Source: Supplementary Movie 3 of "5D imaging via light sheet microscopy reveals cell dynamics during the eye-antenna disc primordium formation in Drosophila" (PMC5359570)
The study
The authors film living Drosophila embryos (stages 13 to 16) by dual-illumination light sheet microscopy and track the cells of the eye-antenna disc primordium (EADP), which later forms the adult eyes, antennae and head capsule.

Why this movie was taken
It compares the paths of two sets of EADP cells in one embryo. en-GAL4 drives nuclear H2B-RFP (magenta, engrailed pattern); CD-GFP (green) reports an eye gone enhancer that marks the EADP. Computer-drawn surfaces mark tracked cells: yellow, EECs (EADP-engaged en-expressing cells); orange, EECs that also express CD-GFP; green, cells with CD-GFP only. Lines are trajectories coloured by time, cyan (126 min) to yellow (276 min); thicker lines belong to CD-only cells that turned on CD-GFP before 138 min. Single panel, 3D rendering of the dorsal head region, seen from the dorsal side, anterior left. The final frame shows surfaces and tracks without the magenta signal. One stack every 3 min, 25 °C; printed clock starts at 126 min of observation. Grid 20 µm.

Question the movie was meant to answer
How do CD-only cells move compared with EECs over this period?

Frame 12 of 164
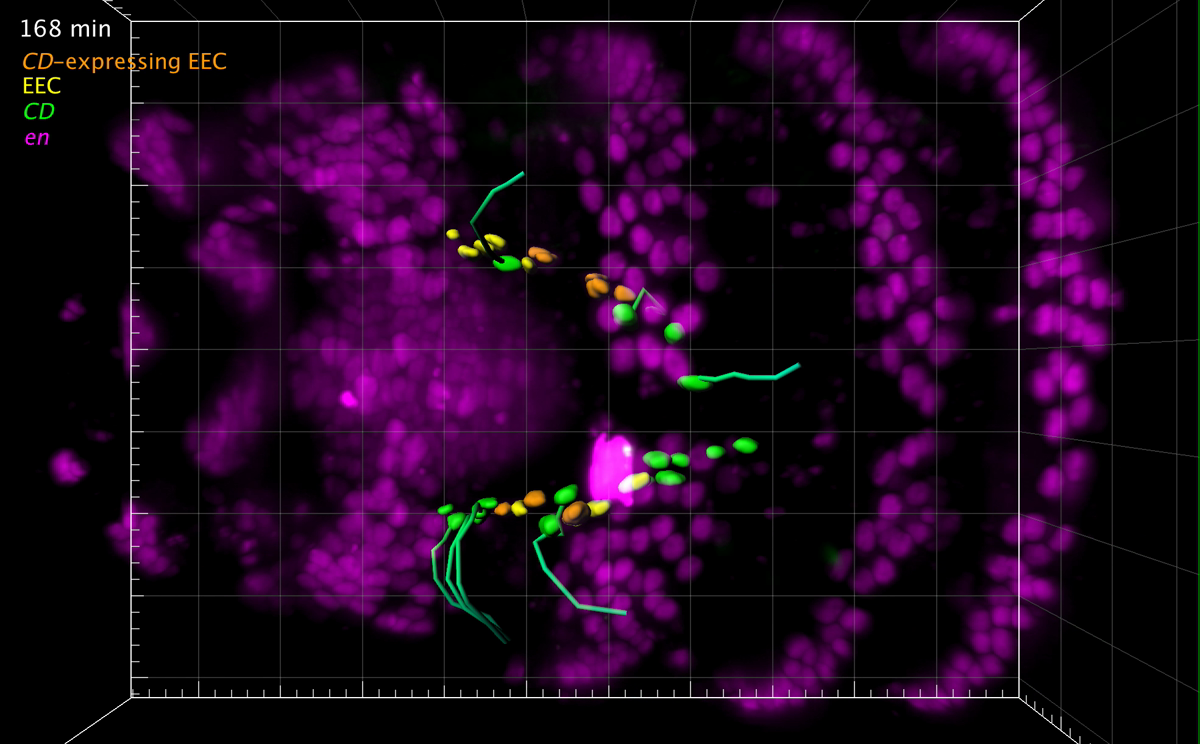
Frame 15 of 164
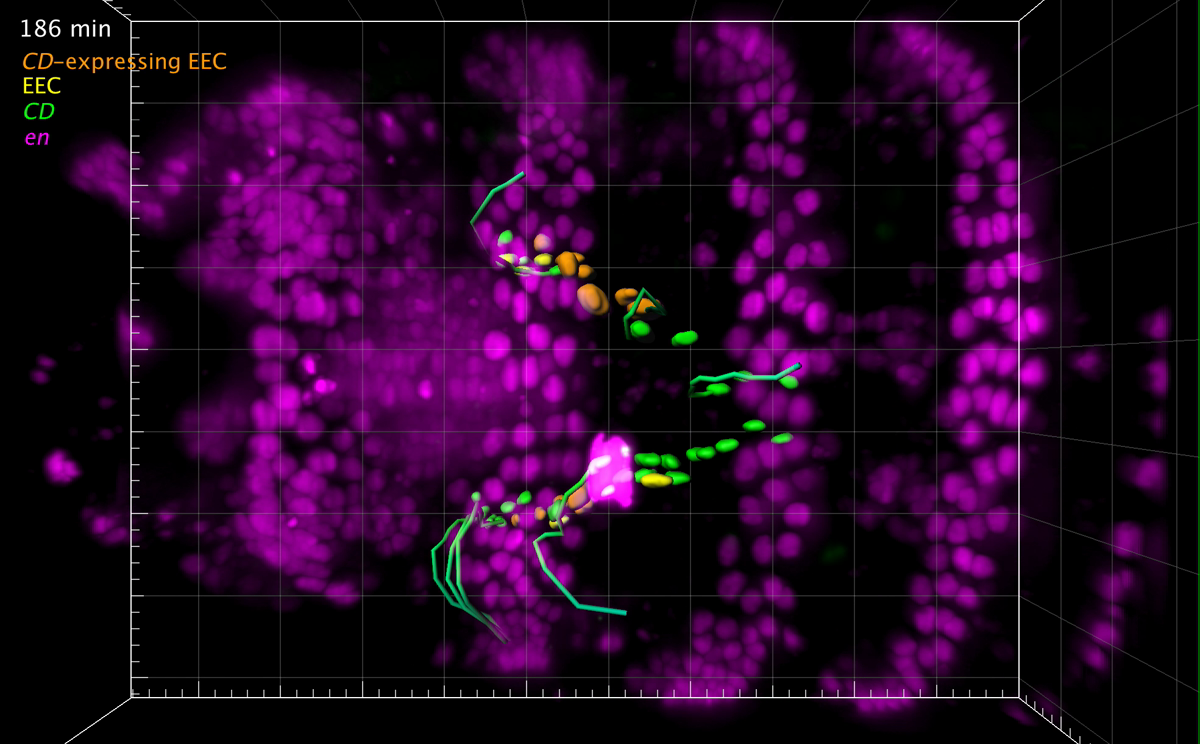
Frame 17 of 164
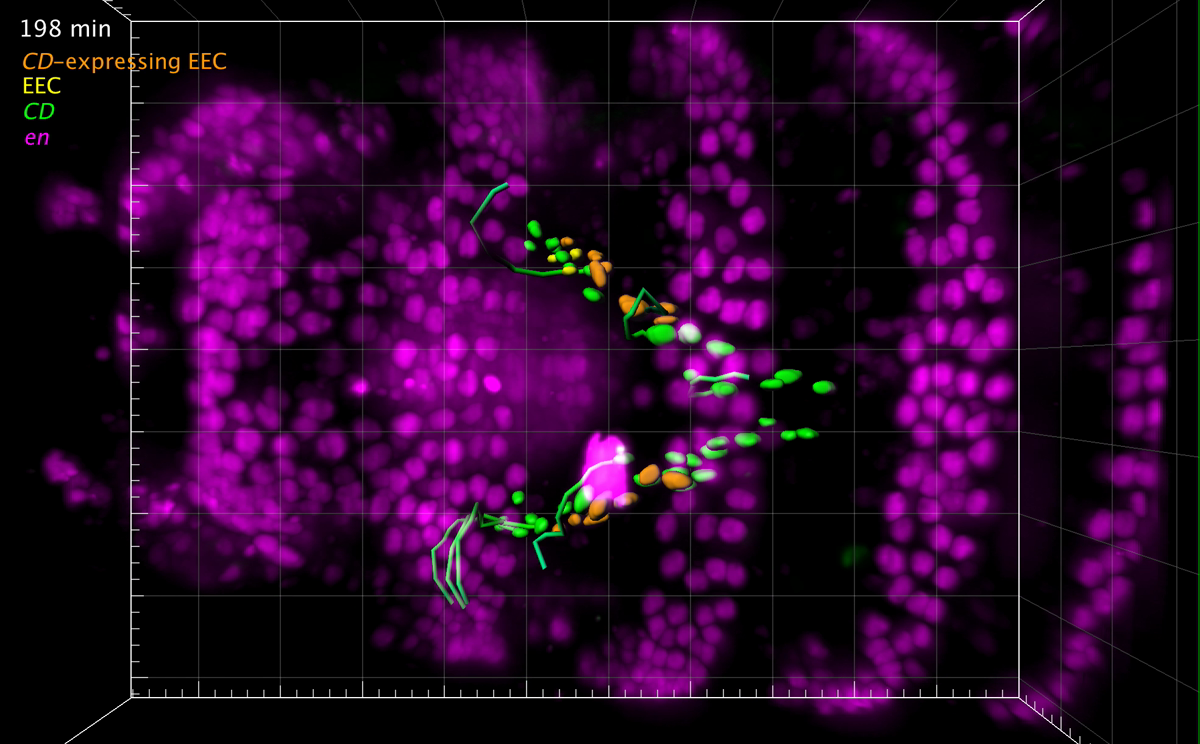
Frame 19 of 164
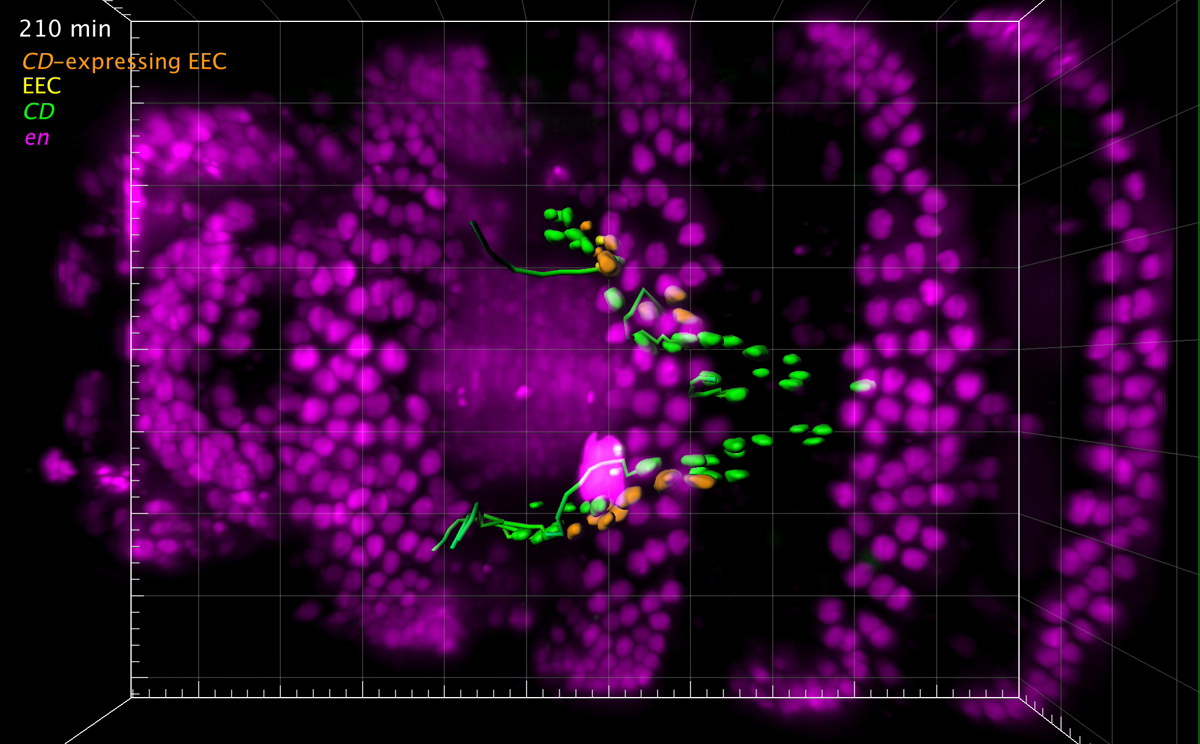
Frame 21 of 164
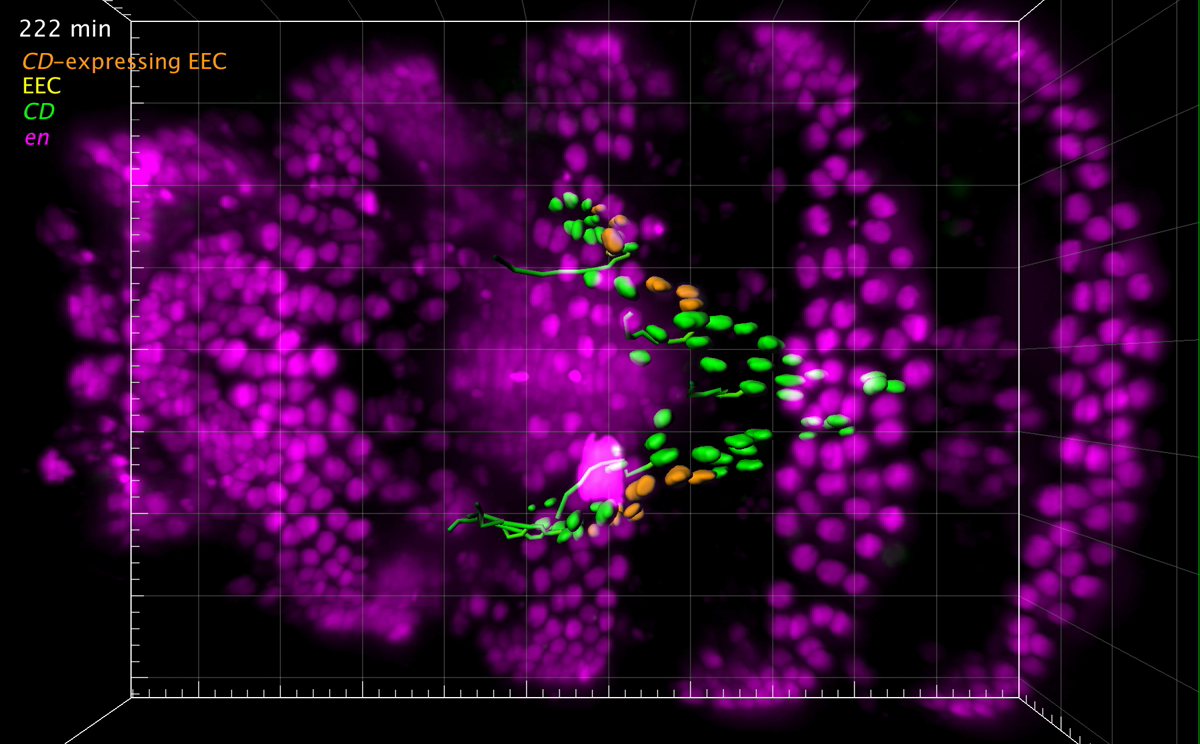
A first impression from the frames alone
The rear edge of CD expression advances faster than tracked cells, then stops. From about 168 to 240 min the rear tip of the CD-only population moves back by roughly 45 µm, about twice the retreat of the lone early CD-only cell nearby (about 23 µm over the same period). After about 240-252 min the edge stops or edges forward, although tracked cells keep moving back. The edge therefore probably includes a spreading front of enhancer activation with a definite end point, not only transported cells. A boundary in competence or signal could set the stop, as could arrival at a mechanical limit. Later GFP detection or unequal stretching between tracked cells could also create the apparent front.

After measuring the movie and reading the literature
Primordium tail advances, stops; other cells catch up
In two fly embryos the tail of the forming eye-antenna primordium slides backward and then halts while cells further forward keep coming; in one embryo most of the slide is a moving cell, and in the other the share due to newly lit cells cannot be settled.

The decisive test cannot be run here: most tail nuclei are invisible before the CD marker turns on, so nobody can follow them back past onset in these movies. Re-linking the drawn nuclei is the available substitute, and it leaves the main embryo unsettled.

During stages 15-16 the future eye-antenna disc forms a V that slides backward under the epidermis while the eyg CD enhancer switches on in more cells. The first reader saw the tip retreat about twice as far as one early-labelled cell, then stop, and proposed a spreading activation front.

The observation holds. In the main embryo the tip moves 45 um from 168 to 240 min and is flat after 252 min. The lone cell retreats about 18-23 um by 240 min, then another 16 um or so. It is one cell, and it reversed direction near the baseline time. Movie 4, a second embryo, gives 37 um between 186 and 246 min and then a stop: 2 of 2.

After the stop, nuclei further forward keep moving back in both embryos (about 0.2-0.4 um/min; 143 and 127 links) while the tip zone is near zero (2 and 5 links). That fits the condensing the authors show later.

What drives the advance is less clear. In embryo 2, the tip link survives every assumed motion in 6 of 8 steps and 7 of 8 assumptions in a seventh, carrying 67-84% of the 186-234 min advance. There a moving cell is most of the edge. In the main embryo only 5 of 9 steps survive, carrying 46 of 174 px, and the two biggest jumps are ambiguous. New nuclei beyond the front at 186, 222 and 240 min allow a larger activation share.

One claim I first favoured went against the data: tail cells are not generally faster than cells ahead. Fig. S10 says medial cells are pulled back earlier, not faster.

The paper reports onset without division, a rising CD+ count and onset to about 270 min, latest in the posterior-inner layer. So activation overall does not end when the edge stops; only rear recruitment might.

Best reading: carriage plus rear onset, in proportions that may differ between embryos, ending in compaction. Cause of the stop, force and signal are untested. Positions are 2D projections of manually chosen cells. Open-access searches found no other live study.

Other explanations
1. Spreading activation front with a defined stop as MAIN driver (about 22%). For: main-embryo births beyond the front at 186, 222 and 240 min; both biggest tip jumps are compatible with a new cell. Against: embryo 2, where 67-84% of the 186-234 min advance is one linked cell. CD onset continues to ~270 min after the edge stops, and CD+ number still rises after 234 min, so only rear activation could end.

2. Tracking, threshold or GFP-delay artefact makes the apparent front (about 18%). For: manual back-tracking, selection of stage-16 members, GFP delay, ambiguous main-embryo links. Against: 2 of 2 embryos have the same shape and nearby stop times.

3. Cause of the stop: mechanical end point/compaction or signal boundary (unresolved). Continued motion elsewhere and Fig. S8 shortening fit compaction; nothing tests a signal. Superficial en stripes slide over the tip in projection, so are not an obvious wall.

4. Lone cell a poor yardstick (contributes, not exclusive): n = 1, and it reversed near the 168-min baseline.

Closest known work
PMC5359570 (opened; source and nearest): same embryos; reports gradual CD onset without division, collective posterior movement, medial cells pulled earlier, later condensing. Left as new: edge kinetics, the stop at ~246-252 min in 2 of 2 embryos with motion continuing elsewhere, and a partial carriage estimate in one embryo.
PMC9836018 (opened at search terms only): segmental origin of the eye-antennal disc; the passage returned has no such kinetics.
PMC5796731, PMC11708921 (listing only): head transcriptomes, toy enhancers.
Four searches returned no other live study of EADP movement; open-licence titles and abstracts only.

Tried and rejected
- 'Tail cells move faster than cells ahead' as a general claim: withdrawn; no robust gradient in either embryo.
- 'Onset is a fifth to a third of the main-embryo advance': withdrawn; depends on ambiguous links.
- Rigid-shift matching: match scores 0.3-0.6, erratic steps.
- Median link displacement: main embryo 3-122 px (168-240 min) and embryo 2 21-91 px (186-246 min) by assumed motion.
- Links unchanged across assumptions favour small displacements, so speeds in a check may be biased low.
- Raw GFP in Movie 1 after 276 min: rear percentile wanders with wriggling; resumption cannot be judged.
- 'Edge moves forward after 252 min': -9 px main, about +4 px embryo 2 (941 to 945); noise.

